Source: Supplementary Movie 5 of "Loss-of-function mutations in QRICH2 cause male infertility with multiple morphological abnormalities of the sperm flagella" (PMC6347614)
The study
The authors came to QRICH2 by exome sequencing of infertile men. They made Qrich2 knockout mice with CRISPR-Cas9 (exons 1 and 2 deleted) and compare their sperm with wild-type sperm by histology, electron microscopy, computer-assisted sperm analysis and live video, to test what the gene does in male reproduction.

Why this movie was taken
It is the knockout half of a pair; Supplementary Movie 4 is the wild-type control. It shows material collected from the cauda epididymis and vas deferens of Qrich2 knockout males (4 animals were studied). For the control movie, sperm were put in HTF medium, kept at 37°C for 10 min and loaded on a chamber slide under a phase-contrast microscope; the same handling is presumed here but not stated. Single greyscale panel, no fluorescent marker. The file has 62 frames of 320 by 240 pixels; no clock or scale bar is visible in the frames seen, and the frame interval and magnification are not given.

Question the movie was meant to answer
What do the number, shape and movement of sperm look like in a sample from knockout males?

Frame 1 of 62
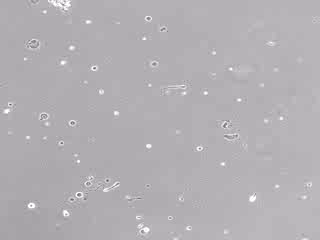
The cauda epididymis and vas deferens normally store a dense population of mature sperm. In mouse, each has a hooked head and a flagellum over 100 µm long: an axoneme whose dynein motors slide microtubules to make it bend, supported by outer dense fibres and a fibrous sheath, with mitochondria packed around the midpiece. Warm medium such as HTF normally lets stored sperm swim vigorously. Here the animals lack QRICH2, so the sample tests whether germ cells can still complete sperm, build a working tail and deliver cells to the storage site.

The sample already looks poor in recognisable sperm. Small, round, refractile bodies are scattered through the fluid, and I cannot identify a hooked head carrying a long tail. The round bodies could be shed immature germ cells, cytoplasmic remnants, or detached or tailless heads; the larger granular one is probably a whole round cell. A few short, rod-like bodies might be malformed sperm or stubby flagella, but could also be debris, and the clump at the edge of the field is probably aggregated cells or debris. Compression may hide thin tails, so their absence is not proven. One frame cannot show motility; the coming frames must separate self-propelled beating from drift and Brownian jiggle.

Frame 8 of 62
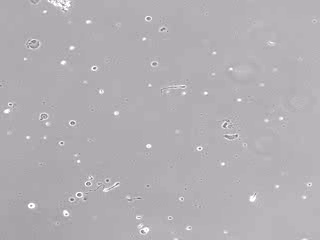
Nothing in the sample propels itself over this interval. The round bodies, the short rods and the granular cell keep their positions and orientations relative to one another to within a few hundredths of the granular cell's width, and no rod bends or swings. A working mouse sperm flagellum typically beats several times a second, and even a sperm stuck by its head usually wags its tail. The wild-type movie of the pair, in the same file format, shows the contrast: most of its elongated cells change shape or place within eight frame steps. The stillness here therefore suggests that these rods either lack a working axoneme or are not sperm at all, provided the two movies were recorded at similar rates, which is not stated. The interval is too short to say whether the fluid is quiet, since a slow drift would shift a free body by less than can be resolved here.

A thin, wavy strand is now clearer between the round bodies and the rod in the lower cluster. It could be a thin tail or tail fragment, but its appearance is probably compression resolving detail, as with the faint out-of-focus rings, rather than growth or movement.

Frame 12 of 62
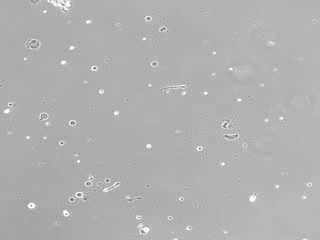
The sample remains immotile: no body swims, and none of the rods bends, pivots or wags at any step of this interval. The thin, wavy strand in the lower cluster keeps its curves, so if it is a flagellum or fragment, it is not visibly passing a bending wave. That would fit an axoneme that is misassembled, or intact but without dynein-driven sliding; a dead cell or a non-sperm strand would look the same.

Even the smallest round bodies show no clear Brownian jiggle. They have probably settled on or stuck to the glass, or the interval is too short, and compression that repeats image blocks could hide very small movements. Stillness of the round bodies therefore says little about QRICH2, since they have no visible tail to move them. The informative cells are the few elongated ones, and so far none shows a working tail.

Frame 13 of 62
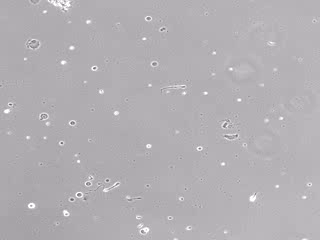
The sample stays immotile across this single step: no elongated cell bends, pivots or advances, and the round bodies hold their places. The faint specks and rings that sharpen together across the field reflect a compression refresh, not cells arriving.

That refresh does help with form. The long rod in mid-field now reads as one continuous body, thicker at one end and tapering to a thin, sharply angled tip, and a smaller one beside the lower cluster also looks like a small body with a short, straight extension. These could be sperm with short or bent tails, which would mean that some germ cells without QRICH2 begin a flagellum but do not complete or maintain it. I cannot see a hooked head on either, so fragments or debris remain possible. The angled tip keeps its angle, so it is a fixed kink rather than a passing bend, though one frame step is too short to judge beating on its own.

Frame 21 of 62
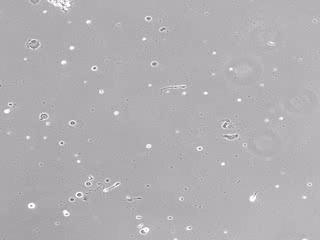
The sample stays immotile: over these eight frame steps no elongated body bends, pivots or advances. The sharp angle at the thin end of the long mid-field rod holds throughout, which strengthens the reading of a fixed kink over a bend caught mid-beat. If the movie runs near ordinary video rate, which is not stated, the frames so far span most of a second, enough for a beating mouse sperm to complete several strokes (roughly 3–9 per second in other work, PMC4354980).

One more candidate, apart from the lower cluster, is a bright, rounded body with a short, tapering projection that also stays still. It could be a misshapen head with a tail stub, or a germ cell remnant with residual cytoplasm; no hook is resolved. If it and the rods are sperm, tail assembly probably failed early, leaving too little axoneme to generate a wave. In the wild-type movie, elongated cells change visibly over the same number of frames, so normal beating should have registered here if the two recordings match. That comparison does not separate a failed tail from a dead cell, so the stunted shapes still matter.

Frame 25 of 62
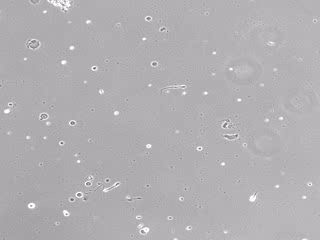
The sample stays immotile: over these four steps no rod, stub or strand bends, pivots or advances. A few bright, slightly out-of-focus round bodies are not quite still. Since frame 13 they have crept the same way by up to about 3–4% of the granular cell's width, which suggests slow fluid drift carrying loose material past settled bodies.

The still field also allows a size comparison. The longest rod spans just under two diameters of the granular round cell. It is also about as long as, or slightly longer than, the thick, easily seen part of many wild-type sperm in the control movie, if the magnification is the same. That part is probably head plus midpiece, about 29 µm in mice out of a total near 125 µm (PMC4277342). The rod may therefore be a head and midpiece whose tail ends soon after the kink. Wild-type principal pieces are themselves barely resolved in this format, so its visible length alone does not prove that the rest of the flagellum is missing.

A crescent-shaped body beside an irregular dark one, also still, recalls the sickle outline of a mouse head. It is about as wide as the granular cell, probably too large for a bare head, so retained cytoplasm or debris is more likely.

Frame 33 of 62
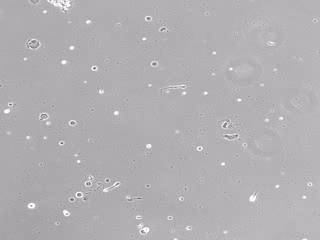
The sample stays immotile: over these eight frame steps no rod, stub or strand bends or pivots, and the kinked tip of the long rod keeps its angle. The loose round bodies go on creeping in their common direction, too slowly and too steadily to be swimming.

Just past the movie's midpoint, no cell has visibly swum into or across the field either. That extends the evidence beyond the few elongated bodies in focus, because even a small motile fraction in the surrounding fluid could send a swimmer through, although one field and an unknown duration cannot exclude rare ones.

The make-up of the sample also speaks to number. Only about four or five bodies are elongated enough to be candidate sperm, against dozens of small round ones, whereas the wild-type movie has at least forty elongated bodies in one field. If the two samples were prepared at similar dilution, few germ cells without QRICH2 probably completed sperm formation and reached the storage site. The round bodies say less about where development failed: most are only a third to half as wide as the granular cell, so many are probably cytoplasmic droplets, fragments or loose heads rather than whole germ cells. Testis histology would have to show whether spermatids are the stage affected.

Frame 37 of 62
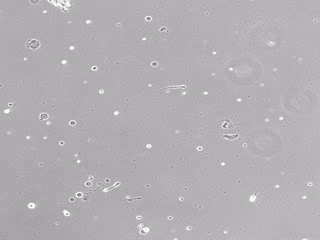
The sample stays immotile: across these four steps no elongated body bends, pivots or advances, and the long mid-field rod keeps both its outline and its kinked tip. This adds little new evidence on beating.

The rod's form is worth a closer look. Its dark core looks uneven along its length inside the bright phase halo, with a denser oval spot at the thick end. Many wild-type sperm in the control movie also show a dense oval end on a slimmer shaft, so the rod is probably a sperm with its head at the thick end and a midpiece behind it. Wild-type shafts look just as broken at this resolution, so the uneven core is no evidence of disordered outer dense fibres, sheath or mitochondria. The more telling feature is the abrupt kink and the short, thin end beyond it. Electron microscopy would have to show the internal structure.

A very faint thread also trails from a small dark dot to the upper left of the rod, and it does not move. It may be a thin tail or a detached fragment, so the count of candidate sperm remains a minimum.

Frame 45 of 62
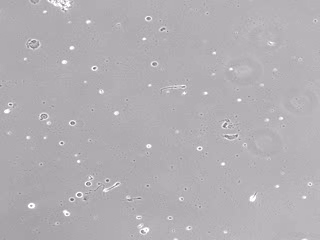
The sample stays immotile: through these eight frame steps no elongated body bends, pivots or advances, while the loose round bodies keep creeping together at a fraction of a cell width.

The candidate sperm are all still, but they do not share one shape. One is a long rod with a kinked thin end, another a small body with a short extension, and another a rounded body with a tapering stub. A shorter rod has a dense end like a head and a bright, rounded other end, from which a fine line seems to hook back toward the wavy strand. If these join, the strand is this cell's folded tail, and its whole visible length would exceed that of the long rod. If these are sperm, losing QRICH2 probably does not stop every tail at one fixed step, but leaves tails that are short, bent or irregular to different degrees. In men with other flagellar gene defects, a single mutation commonly gives such a mix (PMC11506864). Debris would also vary in shape, so this fits a tail-assembly defect without proving it.

The faint thread noted earlier is still present in the same place, so it stays a weak candidate for a tail.

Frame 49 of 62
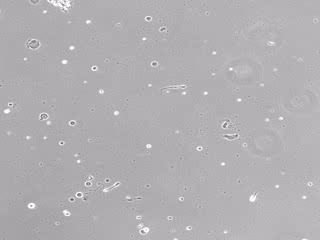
The sample stays immotile: at each of these four steps the rods, the stub and the wavy strand keep their shapes and positions, and the long rod's kinked tip neither straightens nor swings. So short an interval adds little to the case against beating.

The faint thread by the small dark dot now reads more clearly as a thin, nearly straight line in the same place. Compression has probably changed how well it resolves, since nothing moved. It could be a thin, detached flagellum fragment, or a tiny head with a thread-like tail, but debris is equally possible. If it is a tail, it carries no visible bending wave, and it shows that the thinnest tails could be undercounted here.

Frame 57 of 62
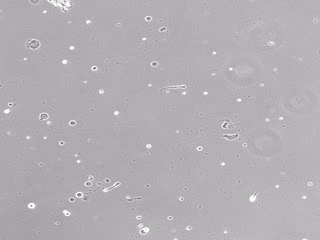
The sample stays immotile: across these eight frame steps no rod, stub or strand bends, pivots or advances. If the movie runs near video rate, the frames so far cover about two seconds, ample time for a beating mouse sperm to show many strokes.

If the elongated bodies are sperm, this has a direct consequence for fertility. In mice, sperm must generally swim to pass the uterotubal junction and penetrate the egg's coat, so stunted, still cells would probably not fertilise naturally, even apart from their scarcity. The stillness does not show whether they are alive. In a bull lacking QRICH2, sperm were almost all immotile, yet about 4–12% were viable by dye exclusion (PMC8900305), so immotile and dead need not be the same. A viability stain would separate the two here, and adding ATP to membrane-stripped sperm would test whether any axoneme present can still slide.

The thin line by the small dark dot persists without moving or bending, which makes it a real object, though still only a weak candidate for a tail.

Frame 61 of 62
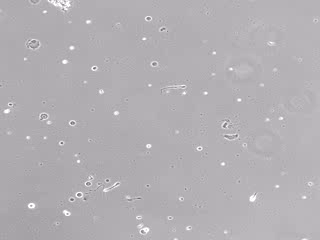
The sample ends as it began, immotile: over these four frame steps no rod, stub or strand bends, pivots or advances. The faint specks and rings that blur at the last step are lost to compression, not cells leaving.

Taken together, this field shows few candidate sperm, with short, kinked or otherwise misshapen outlines, and none beating. The wild-type movie, by contrast, is crowded with elongated cells that move from frame to frame. If the bodies here are sperm, the simplest explanation is that germ cells without QRICH2 fail to build or maintain a full flagellum, so few sperm reach storage and those that do cannot swim. Whether QRICH2 is a structural part of the tail or stabilises other tail components cannot be seen here. Later work on Qrich2-knockout mice reports reduced tubulin glutamylation and unstable microtubules in the sperm tail (PMC11006759), which would fit poor maintenance as well as poor assembly.

Sperm counts and testis histology must still settle number, since one field at unknown dilution cannot.

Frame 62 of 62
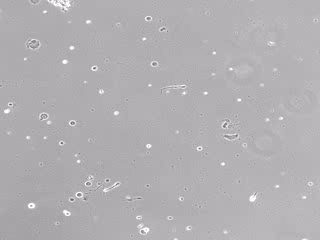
The sample stays immotile in this last step: no rod, stub or strand bends, pivots or advances, and the crescent-shaped body and its dark neighbour keep their outlines. Faint specks lost at the previous step reappear in part, as expected from compression rather than from cells moving.

Not everything in the sample has been still. Since frame 13 about eight round bodies, most of them bright and slightly out of focus, have crept in roughly one direction by about a tenth of the granular cell's width. The rods, the strand and most in-focus bodies moved less than a hundredth. The shared direction and steady pace point to slow fluid drift, not swimming, and show that the recording does register very small displacements. A brief weak twitch of a short tail could still be lost to compression, but ordinary beating should not be: in the wild-type movie, in the same format, nearly all elongated cells have changed shape or place within twelve frames. Their stillness here is therefore most plausibly a property of the knockout sample, from tails too short or disorganised to beat, or from dead cells, with matched recording assumed.

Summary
A mouse sperm normally swims because dynein slides microtubules within a flagellum over 100 µm long, braced by outer dense fibres and a fibrous sheath. In this Qrich2-knockout sample, no complete cell of that kind is recognisable. From frame 1 to 62 the field holds mostly small round bodies, a granular round cell, a clump, and four or five elongated bodies that could be sperm with short, kinked or irregular tails. None of these bends, pivots or swims, and the long rod's thin end keeps its kink from frame 13 to 62.

The sample is not perfectly still. Between frames 13 and 62 about eight round bodies, mostly bright and slightly out of focus, creep in roughly the same direction by about a tenth of the granular cell's width, while the rods and most in-focus bodies stay put. This is probably slow fluid drift past settled material, not swimming. The likeliest account is that germ cells without QRICH2 fail to build or keep full tails, but sperm identity is unproven.

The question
The movie answers much of it when set beside its wild-type pair. Movement is clearest: from frame 13 on, the elongated bodies keep their form and place to the end, whereas nearly all elongated wild-type cells have changed within twelve frames. This assumes matched recording; brief weak twitches could still be missed. Shape is suggestive: frames 13 to 62 show rods, one kinked, and a rounded body with a tapering stub, with no resolved hooked head or full-length tail. Visible length alone is weak evidence, because thin wild-type principal pieces also barely resolve in this format. Number looks low, with four or five candidate sperm against at least forty elongated bodies in the wild-type field, but dilution is not stated and one field cannot give a count. Few, malformed and immotile sperm is therefore the best reading, and it agrees with the low count, immotility and abnormal tails of QRICH2-deficient bulls (PMC8900305). Sperm counts, testis histology and electron microscopy are needed to establish number, stage and structure.

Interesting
1. The candidate sperm differ in form. One short rod may continue, through a hairpin, into the thin wavy strand, making a folded tail rather than a stub. If these are sperm, tails may stall at different stages, bend, or form and then break. Confidence is low to moderate. Staining acetylated tubulin, fibrous sheath and DNA in testis, caput and cauda sperm would show whether abnormal tails are already present in the testis.

2. Round bodies far outnumber elongated ones, and most are a third to half as wide as the granular cell. They may include cytoplasmic droplets, fragments, loose heads and some shed germ cells; the granular cell could also be a leukocyte. Confidence is high for the abundance here, low for identity. DNA, acrosome, germ-cell and CD45 staining, with wild-type samples handled alike, would sort them.

3. Some round bodies creep together while the rods stay fixed. The rods may be stuck to the glass, which would block swimming but not necessarily tail wagging. Confidence is high for drift, low for adhesion. High-speed imaging on non-stick slides, with viability staining and ATP reactivation of demembranated sperm, would separate adhesion, death and a failed axoneme.

